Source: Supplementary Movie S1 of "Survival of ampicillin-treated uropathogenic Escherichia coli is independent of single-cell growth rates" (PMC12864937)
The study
The authors grow a clinical isolate of uropathogenic E. coli (strain CFT073) in a microfluidic device, film single cells before, during and after ampicillin, and ask how each cell's growth before the drug relates to its fate.

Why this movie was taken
It is one example chamber from the experiments in rich LB medium, which flows throughout. Ampicillin (50 µg/ml) is added to the flow from 152 to 392 min ("AMP" in the movie), then washed out. Cells carry a plasmid expressing YFP (green); the authors use loss of YFP fluorescence as the sign of cell lysis. Phase contrast is shown in red, merged with the green. The large outer circle is an SU-8 microchamber patterned on the coverslip; the small inner circle is an SU-8 pillar supporting the overlying membrane. The white arrow marks a cell the authors follow. One image every 4 min, 0 to 796 min (clock top right, in minutes). Scale bar 10 µm.

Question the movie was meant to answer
How do individual cells, including the arrowed one, behave before, during and after ampicillin exposure?

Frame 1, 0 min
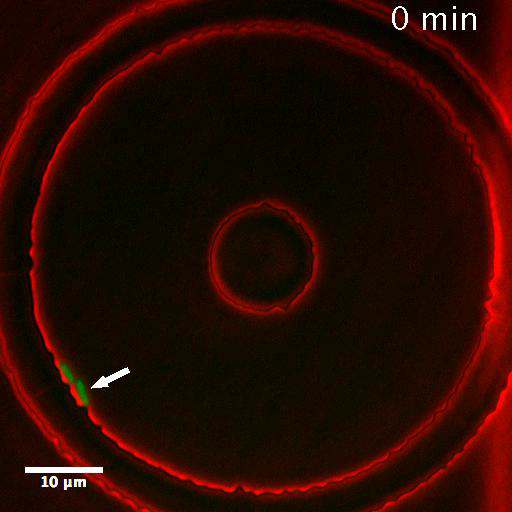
Two rod-shaped *E. coli* CFT073 cells lie almost end to end against the chamber wall, and one of them is the arrowed cell. Both hold YFP, so their envelopes are intact and they have been making protein. They are roughly 3 µm long, with the arrowed cell slightly longer. They may be sisters from a recent division, but one frame cannot show that, or whether either is growing.

In rich medium such cells typically elongate and divide every 20 to 30 minutes. Their shape depends on the peptidoglycan wall, which holds back turgor pressure while hydrolases cut it and penicillin-binding proteins insert and crosslink new strands. Ampicillin acylates those proteins. In other work, blocked crosslinking together with continued cutting and futile synthesis weakens the wall until the cell bursts, and faster-growing cells usually lyse sooner. A burst cell would spill its YFP, which is why fluorescence loss serves as the death signal here.

The drug arrives at 152 min, so the next two and a half hours record each lineage's growth history. The experiment asks whether that history, including any slow or absent growth, predicts who lyses and who survives. The rest of the chamber is empty, leaving ample room for descendants.

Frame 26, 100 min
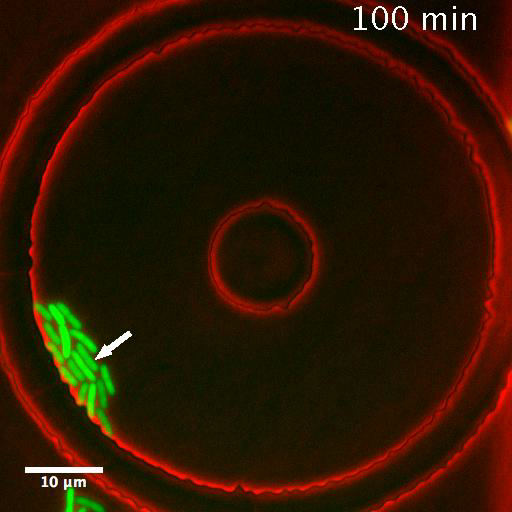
Both founders are growing and dividing, which settles the earlier doubt. They have become four cells by about 20 min, seven or eight by 48 min and roughly 15 to 17 by 100 min, while the area their YFP covers doubles about every 27 minutes. The arrowed cell divides early, and the arrow then follows one descendant along the colony's open side. No cell has gone dark or stayed conspicuously undivided.

With nutrients flowing, the penicillin-binding proteins are presumably inserting wall along the rods and building septa on schedule. Daughters push neighbours aside, so the colony spreads along the chamber wall and into free space as aligned rods.

YFP per cell also rises although division dilutes it, so synthesis and maturation are outpacing dilution, perhaps as cells adapt to fresh LB. Differences in brightness between close relatives may reflect plasmid copy number or expression noise, or overlapping cells. They do not by themselves show different growth rates.

This active wall-building is what ampicillin will meet 52 min from now.

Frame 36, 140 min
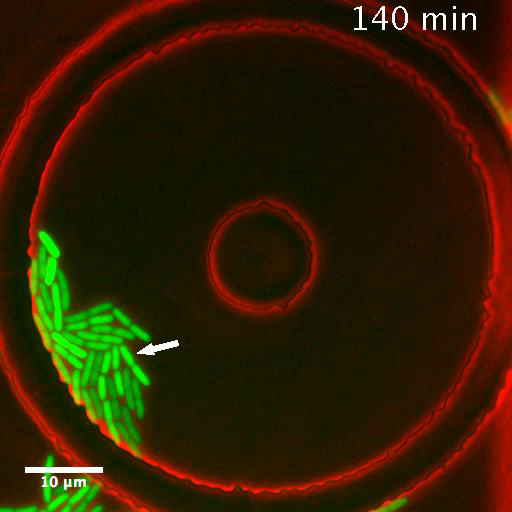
The colony is still in unrestrained growth, going from roughly 16 cells to about 40 to 45 in 40 minutes, with its YFP-covered area doubling about every 29 minutes. The arrowed cell elongates like its neighbours and by 140 min appears to have split into two rods end to end at the open edge. It shows no sign of dormancy or slowed growth. No cell loses its YFP.

Growth also reorganises the colony. Rods first lie along the wall, but from about 120 min those on the open side swing outward into a fan, while a file of cells is pushed along the wall. Elongating rods probably build up pressure that the wall blocks on one side, so they rotate toward free space.

The brightest rods at 100 min give rise to a file of similarly bright cells, so YFP level appears partly inherited, perhaps through plasmid copy number. The dimmer cells at the lower edge remain intact.

Ampicillin, 12 minutes away, will meet mostly actively elongating and dividing cells.

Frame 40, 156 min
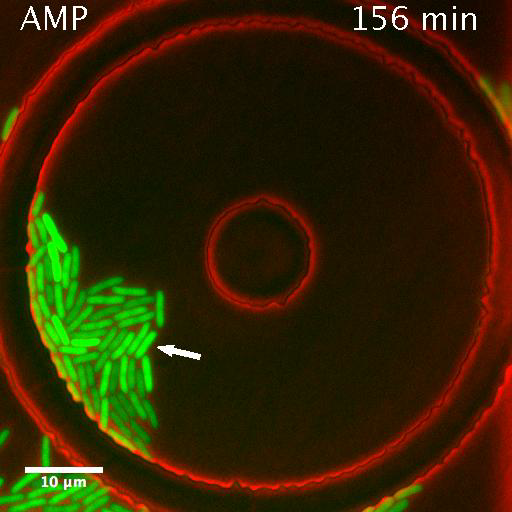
Four minutes into ampicillin, the colony still behaves as an untreated one. Cells keep elongating, and the population reaches roughly 60 to 70, close to what a 30-minute doubling predicts. The file along the wall advances and the fan pushes further into open space. No cell visibly bulges or loses its YFP, so the envelopes still hold.

The arrowed cell and the rod below it confirm the division suspected at 140 min. They come apart at their shared pole, and between 144 and 148 min the arrowed cell pivots to lie parallel with its inner neighbours, probably pushed by their growth. It then lengthens visibly, including after the drug is switched on, so it enters treatment as a newborn, growing cell.

Ampicillin must still reach the chamber, pass the outer-membrane porins and acylate the penicillin-binding proteins. Even then, the existing peptidoglycan should bear turgor until hydrolases open unrepaired gaps. This lack of response therefore says nothing yet about tolerance.

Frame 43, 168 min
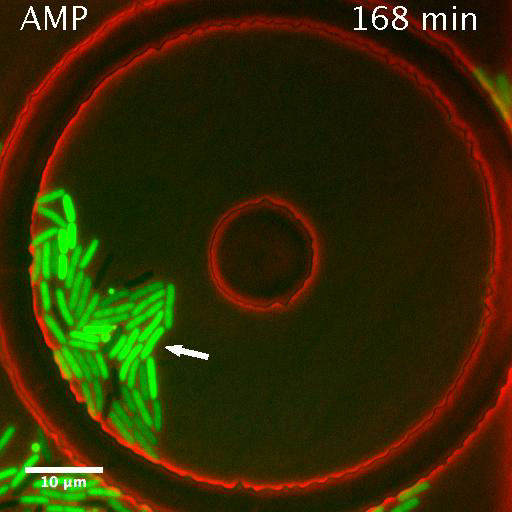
Ampicillin has now begun to kill: the first cells lyse between 160 and 164 min, about 8 to 12 minutes after the switch. Two rods lose their YFP first, one at the open edge of the fan and one inside the colony, and by 168 min at least five are dark. Each goes from filled to empty between consecutive frames, which fits sudden rupture better than gradual shutdown of YFP synthesis. The ghosts stay rod-shaped, so much of the peptidoglycan sacculus probably persists after failing locally. Small round YFP-holding bodies beside lysing cells are probably membrane blebs extruded through such gaps.

Edge and interior cells both die, as do bright and dim ones, so neither position nor YFP level offers obvious protection. The staggered timing probably reflects differences in growth rate, cell-cycle stage or wall damage.

The arrowed cell remains intact. It lengthens from about 3.9 µm at 156 min to about 4.5 µm at 164 min, so it grew into the drug at close to its earlier pace, but gains nothing measurable from 164 to 168 min. Its elongation may be stalling as the first neighbours burst, though one interval is little evidence. Surviving this long does not yet mark it as tolerant.

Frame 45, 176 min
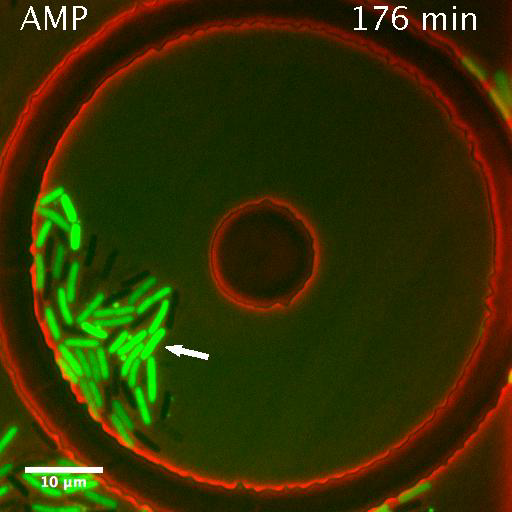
Ampicillin killing is accelerating: about 20 cells lose their YFP in eight minutes, leaving roughly 35 to 40 intact, and lysis now clearly outpaces any division. Many cells have probably used up their remaining wall strength at similar times, because they entered treatment growing at similar rates.

The brightest lineage near the wall shows that close relatives need not burst together, since several of its cells empty by 176 min while one beside them stays filled. Some cells appear to fail more gradually than I described earlier: a rod at the lower edge is dimmer at 172 min and empty at 176 min, suggesting leakage before complete rupture. A rod at the outer tip has tiny YFP-holding specks beside it one frame before it empties, consistent with membrane blebbing through a weak point.

The arrowed cell remains intact and bright but lengthens little over this interval. That could be early growth arrest, though eight minutes is too short to be sure, and many neighbours are also still intact.

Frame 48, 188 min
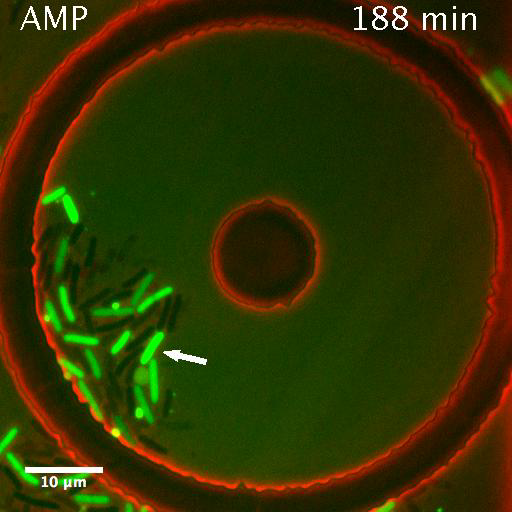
Ampicillin roughly halves the intact population again, from about 35 to 40 cells to about 17 in 12 minutes, with no visible divisions to replace the dead. Wall failure now also shows intermediate stages. By 184 min, a YFP-holding sphere about 2 µm across has appeared among the dim inner rods and is gone four minutes later. Another, beside the rod below the arrowed cell, enlarges between 184 and 188 min. These are probably cytoplasm bulging through large wall gaps, held briefly by membrane alone; in other single-cell work on beta-lactams, membrane bulges swell for minutes before explosive lysis (PMC8372035). Near the colony's lower edge, a rod dims as a bright bleb appears on it, while another small bleb persists throughout the interval, so blebbing need not mean immediate rupture.

The arrowed cell stays bright and unblebbed, although several close neighbours empty around it. It is about 4.7 µm long, barely more than at 176 min, when an untreated cell would have added about a third, strengthening the suggestion of growth arrest. Neighbouring survivors also barely lengthen, however, so arrest alone does not set it apart; it could reflect general drug damage rather than protective dormancy.

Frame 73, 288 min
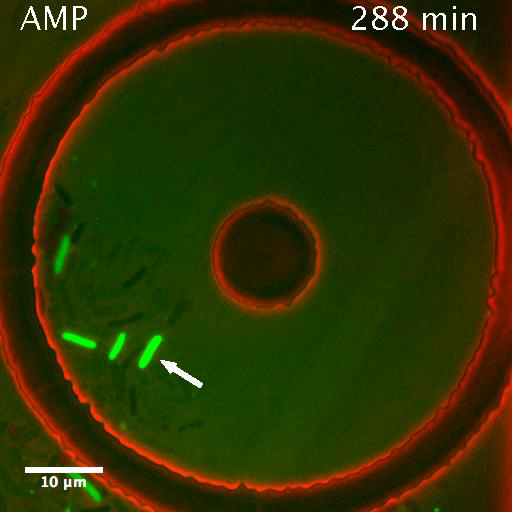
Killing has become biphasic. Wall failure cuts the intact rods from about 17 to 10 by 204 min and 5 by 220 min. One more empties between 252 and 256 min, leaving four, and none is lost by 288 min.

Some cells linger as wall-deficient forms. Between 208 and 212 min one of the brightest rods empties as a compact, bright sphere appears at its pole, so its cytoplasm probably squeezed out through a wall gap within four minutes; the sphere is gone by 228 min. The sphere near the arrowed cell also fades away. A larger body against the chamber wall rounds up to more than 3 µm across by 240 min, keeps that size with small fluctuations, and vanishes between 280 and 284 min, so rounding up only delays death here. The ghosts also fade, probably as their remaining contents and sacculi disperse.

The arrowed cell and its fellow survivors stay rod-shaped, bleb-free and essentially unchanged in length for 100 minutes, long enough for about three untreated doublings. That confirms growth arrest and argues against ordinary resistance, which should permit growth. Since the arrowed cell grew into treatment, its arrest began under the drug. Arrest is not sufficient protection, though: the rod lost after 252 min had not lengthened either. Retained YFP shows intact envelopes; only washout can test viability.

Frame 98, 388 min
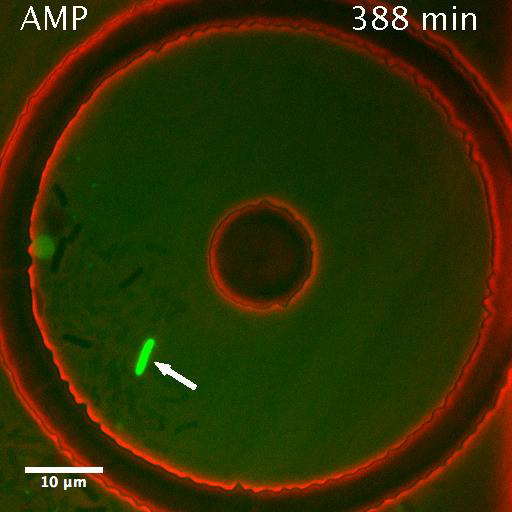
Ampicillin is still killing slowly, so the pause before 288 min was a lull in a slow tail of death and not a stable plateau. Three of the four remaining rods fail despite their growth arrest, leaving the arrowed cell as the chamber's only YFP-filled rod.

The dim rod near the wall puts out a small bleb at 292 min, which grows as the rod dims; by 304 min the rod is an empty ghost beside a faint sphere nearly 3 µm across. Its cytoplasm therefore seems to have moved through a side gap into swelling membrane, which would dilute the YFP. That sphere lasts to 388 min, so rounding up can hold off rupture longer than the earlier sphere suggested, though viability is unknown. The other wall-side rod grows a bleb from 316 min, dims while the bleb stays bright, and loses rod and bleb together between 344 and 348 min. The arrowed cell's shorter neighbour empties between 328 and 332 min without a visible bleb.

The arrowed cell stays bright and smooth, with any lengthening too small to separate from measurement error. Low wall turnover may be protecting it. Washout, 4 minutes away, will test recovery.

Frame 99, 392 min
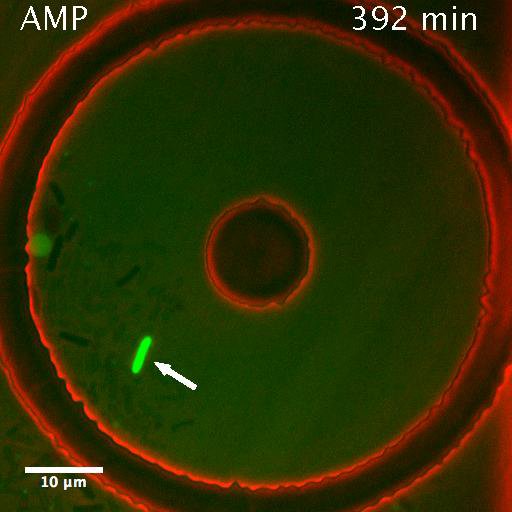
Nothing visibly changes in the last four minutes of ampicillin. The arrowed cell keeps its YFP, its smooth rod shape and its length, so its envelope has held turgor for the full 240-minute exposure. The swollen sphere by the wall also persists, neither bursting nor regaining a rod shape, and the ghosts beside it stay empty. The slight common displacement of cells and chamber is stage drift, not motility.

The drug phase therefore ends with one intact rod out of roughly 60 to 70 cells present shortly after the switch. One survivor is too few to estimate a survival frequency, but its history is informative: its lineage was growing and dividing before treatment, so pre-existing dormancy does not explain its survival.

Ampicillin acylates penicillin-binding proteins very stably, so after washout the cell will probably need newly made enzymes before normal wall synthesis resumes. Regrowth, if it comes, may lag. For now, retained YFP shows integrity, not viability.

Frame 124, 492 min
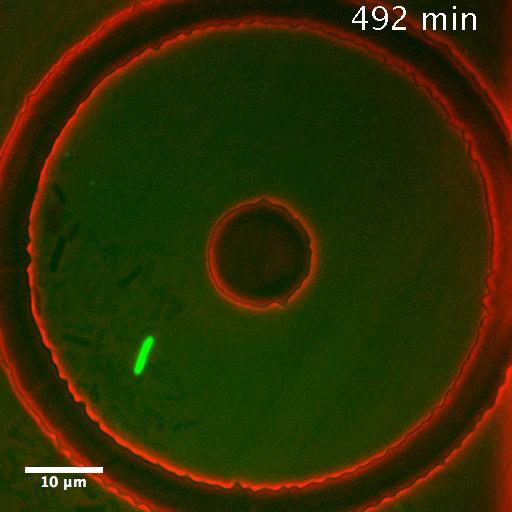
The arrowed cell does not resume growth in the first 100 minutes after ampicillin washout. It stays a smooth, YFP-filled rod without a visible constriction or bleb, and any change in length is within measurement error, although fresh LB would have supported about three doublings of an untreated cell. Its arrest therefore outlasts the drug supply. The cell may be in a long lag while it replaces acylated penicillin-binding proteins and repairs other damage, or in a deeper dormancy. Stable YFP could also persist in an intact but dying cell, so viability is still unproven.

The swollen sphere by the wall keeps its signal until 424 min and loses nearly all of it by 428 min, about 35 minutes after washout. So abrupt a loss fits membrane rupture before any wall could be rebuilt, so removing the drug did not rescue this form. Its longer persistence was again only delayed death, and the arrowed rod is now the only YFP-filled cell in the chamber.

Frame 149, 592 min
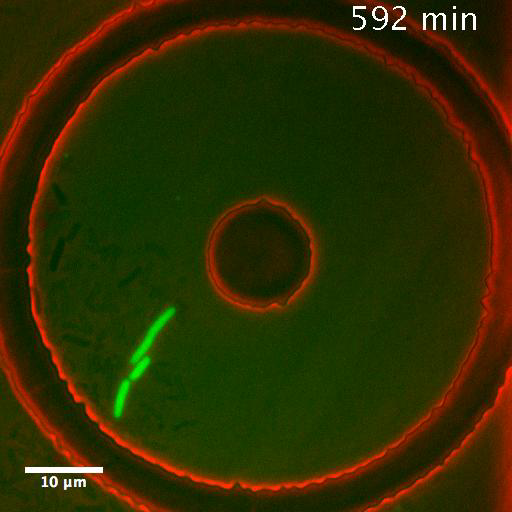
The arrowed cell is a true survivor: it resumes growth and division, which rules out the dying-cell alternative. At 492 min it is about 5 µm long, only some 5% more than at 188 min, so any creep during the arrest was tiny. Clear elongation starts at about 500 min, nearly two hours after washout, and takes it to about 6.3 µm by 524 min and 7.5 µm by 544 min. A gap between two daughters shows by 552 min. The lower daughter divides again by about 580 min, giving three rods, while its longer sister remains undivided at about 8 µm at 592 min.

Growth also accelerates. The first lengthening doubles the cell only in about an hour; between 560 and 592 min combined rod length rises from about 9.5 to 16 to 17 µm, a doubling of about 40 minutes. That is approaching but not yet reaching the 28 minutes before the drug. The smooth rods and completed septa show that elongation and, at least in the shorter daughter's line, division work again, probably with newly made penicillin-binding proteins. The longer sister's dimmer YFP probably reflects dilution by growth.

Arrest under ampicillin followed by delayed regrowth fits persistence, although testing the progeny's drug sensitivity would be needed to exclude a heritable change.

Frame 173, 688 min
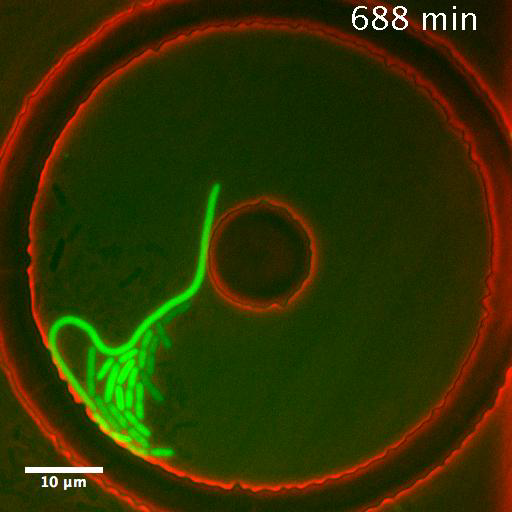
The survivor's progeny recover unevenly: one lineage divides normally, going from two rods to roughly 20 to 25 with a doubling of under 30 minutes, while its long sister grows as a filament that does not visibly divide. From about 8 µm at 592 min, the filament reaches about 19 µm by 624 min, 31 µm by 648 min and roughly 50 µm by 688 min, smooth and without visible septa. It first elongates as fast as an untreated cell; its visible length gains more slowly after about 640 min, though its wall-side end becomes buried among rods.

The filament probably keeps building sidewall while septum assembly is blocked. DNA damage could do this through the SOS inhibitor SulA, or drug damage could linger at PBP3, the septal enzyme, but the movie cannot distinguish them. Either would have to be unequally inherited. Filamentation after drug removal also occurs in some ampicillin persisters of a laboratory *E. coli* strain that were growing before treatment, in minimal medium (PMC12074638).

The filament brightens after 624 min, so it is still synthesising YFP. Its ends meet wall and pillar, and it buckles into a loop as the dividing rods crowd against it. No cell lyses.

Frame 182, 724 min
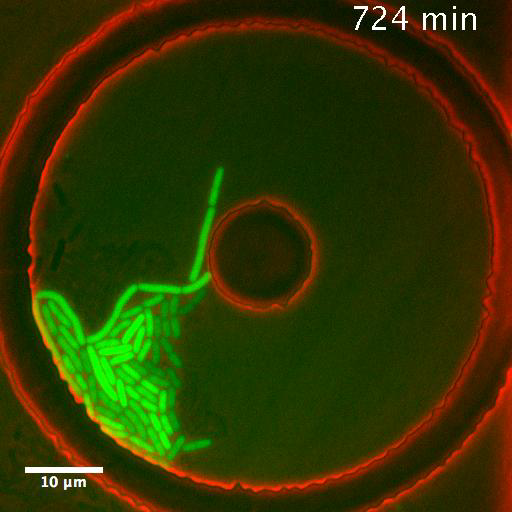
The filament regains division, so its septation block was temporary. Between 696 and 708 min narrow gaps appear at several sites along it, first near its free tip and at the pillar. The pieces part and pivot at the pillar by 712 min, and by 724 min the tip piece is about 5 µm long and several others roughly 9 to 11 µm. Near-synchronous septation suggests a cell-wide block was lifted, either by SOS shutting off and SulA being degraded or by PBP3 function returning. In *E. coli* generally, Min proteins and nucleoid occlusion restrict where septa form (PMC3956765). The broadly regular spacing here hints at continued chromosome replication and segregation, though DNA is unlabelled. Normal-sized progeny also arise from filaments by unequal division in other recovering ampicillin persisters (PMC12074638).

The normally dividing branch reaches roughly 50 to 60 rods, still doubling in under 30 minutes, and its growth packs the filament's loop. The separated segments kink at their new junctions as the crowd pushes. No cell loses its YFP, so both branches now contribute viable-looking descendants to the survivor's lineage.

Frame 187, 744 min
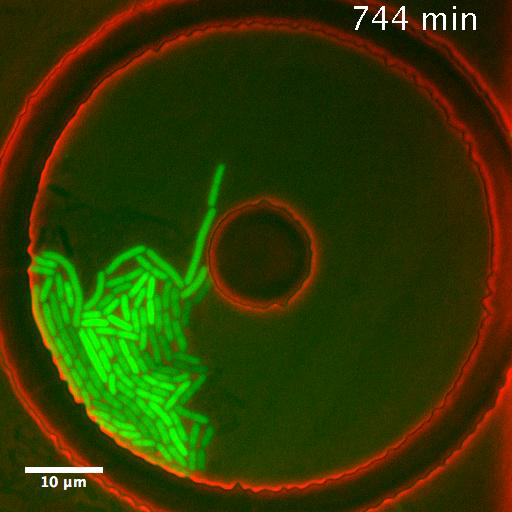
The two branches of the survivor's lineage now differ in growth rate as well as division. The normally dividing branch carries the colony to roughly 90 to 100 rods, a doubling in number close to 30 minutes. The area the whole colony covers grows more slowly, doubling in about 36 minutes against 28 before the drug, so part of the rise in number comes from long cells being cut into shorter ones. The filament's descendants keep dividing: one segment along the open edge, about 9 to 10 µm long, splits into two between 740 and 744 min. But the free tip piece and the one beside the pillar lengthen by only about 5 to 10% in 20 minutes, although a fully recovered rod would add over half its length.

The free tip faces open medium, so crowding is an unlikely cause. Lingering damage or an incomplete chromosome share are possible, but DNA is unlabelled.

Growth pressure drives the colony along the wall, buckles the edge segments outward and shoves aside rod-shaped ghosts, whose sacculi evidently persist. No cell loses its YFP.

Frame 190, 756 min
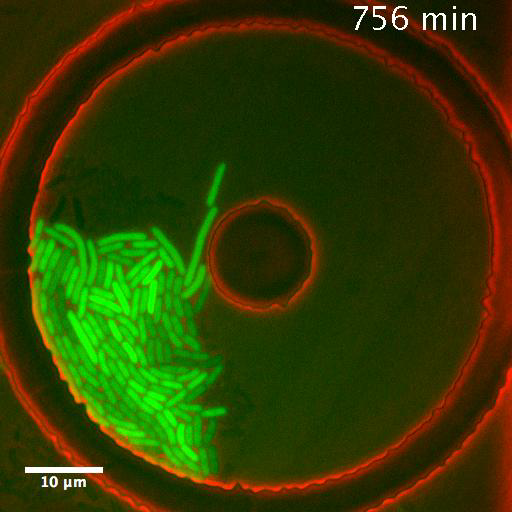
The survivor's progeny keep multiplying, from roughly 90 to 100 rods to about 120 to 130 in 12 minutes, a doubling in number near 30 minutes. Colony area still doubles only every 37 minutes or so, about a third longer than before treatment, so the lineage as a whole has not fully regained its pre-drug growth. Slow growth of the former filament probably contributes, but crowding cannot be excluded. Most of the force comes from the normally dividing branch, whose rods drive the colony front about 4 µm further along the wall and push the rod-shaped ghosts ahead of it.

That pressure also reorganises the filament's descendants. The two halves of the recently divided edge segment lose their end-to-end alignment as one tip swings outward past the other, and a neighbouring curved piece turns beside the long wall-side segment as dividing rods fill the cleft.

The free tip piece is still about 5.5 µm long, and the piece beside the pillar lengthens only slightly. Neither visibly divides, strengthening the case for slow growth in parts of the former filament. Both keep their YFP, so their envelopes are intact; residual damage or unequal chromosome inheritance remains only a possible explanation. No cell lyses.

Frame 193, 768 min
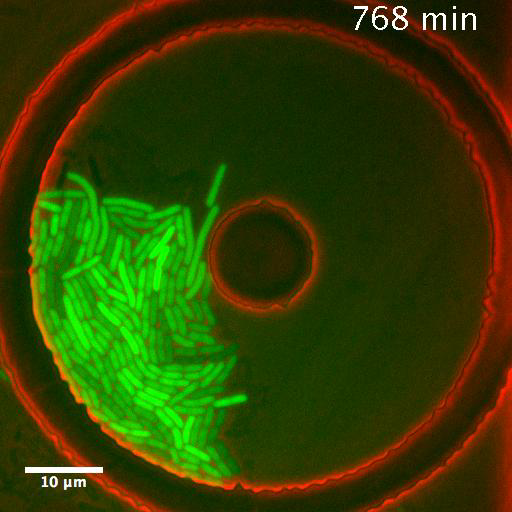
The survivor's progeny keep multiplying, with crowded interior rods growing to a rough count of 150 to 170, while colony area goes on doubling about every 37 minutes, slower than before the drug. Their growth pushes the colony front another 4 to 6 µm along the wall toward the ghosts and about 2.5 µm along the opposite side. Two ghosts slide ahead of that front still rod-shaped, so their sacculi remain stiff some ten hours after ampicillin arrived.

The pressure turns rods as well as moving them. One near the wall is levered crosswise at the leading edge, while another swings from lengthwise to nearly transverse at the base of the long curved segment, probably because faster-growing files push past slower neighbours.

The free tip piece is still about 5.5 µm long, the pillar-side piece gains only a few percent, and the two edge halves reach just 6 to 7 µm. Slow growth thus seems to affect more of the filament's descendants than I noted, perhaps reflecting inherited damage. All stay YFP-filled, and no cell visibly lyses.

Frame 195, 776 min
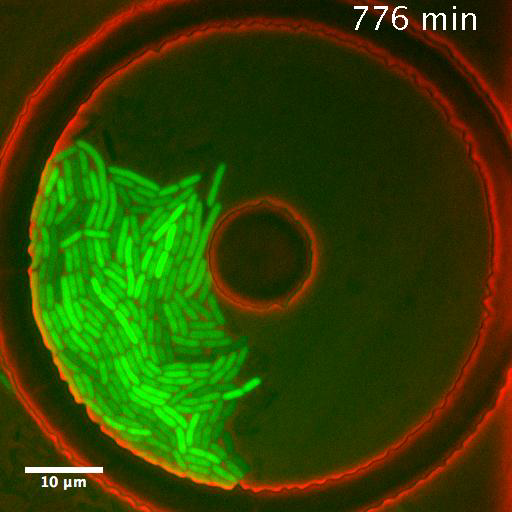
The survivor's progeny are still growing, now very roughly 180 to 200 rods. Some individual cells grow about as fast as before the drug: a slanted interior rod lengthens from about 5 µm to a combined 6 µm as it divides, and its daughters then hinge at their new poles. That is close to the 20% expected in eight minutes with a 30-minute doubling. Colony area gains a little less, about 16% in the same time, so other cells lag.

The pooled growth moves the front along the wall by another 4 to 5 µm in eight minutes, faster than in the previous interval, probably because more growing cells now push through a confined space. At that front, a short crosswise rod swings parallel to the wall, and a rod-shaped ghost is shoved ahead.

An open-edge rod also lengthens and divides in two. If it descends from the filament, slow growth there is less widespread than I suggested. The free tip piece, however, remains about 5.5 µm, undivided and YFP-filled: intact, but essentially arrested despite open medium. No cell visibly lyses.

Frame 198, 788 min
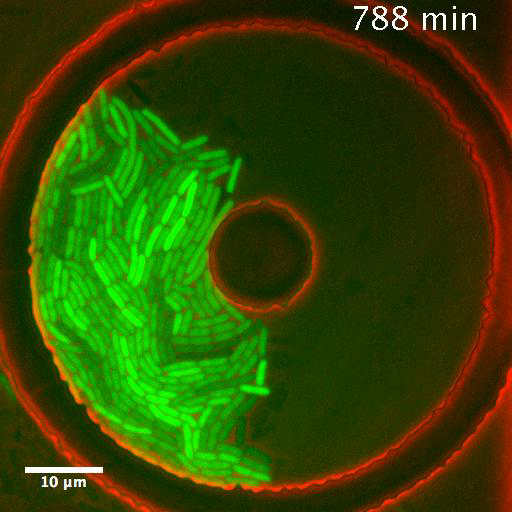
The survivor's progeny are still growing, to very roughly 230 to 260 rods, with the colony's area up by about a quarter in 12 minutes, somewhat less than before the drug. Two interior rods meeting at an angle lengthen from about 3 to more than 4 µm. At the open edge near the colony's lower end, a bright pair gains about 30% in combined length, close to what a 30-minute doubling predicts. Its sisters hinge at their new poles to nearly a right angle within eight minutes, so the septum has probably separated enough for neighbours' pressure to fold the pair.

Growth drives the front another 7 µm along the wall, turning leading rods and pushing a rod-shaped ghost ahead. Other cells squeeze along the pillar, which deflects the expanding colony.

The former filament's long edge rod remains about 6 to 6.5 µm, so slow growth probably persists there. The free tip piece looks shorter, falling from about 5.5 µm to 4.8 µm by 780 min as the advancing edge reaches it. Its YFP looks brighter at the same time, keeping the summed signal nearly constant, so it is probably tilted rather than shrinking or divided. No cell visibly lyses.

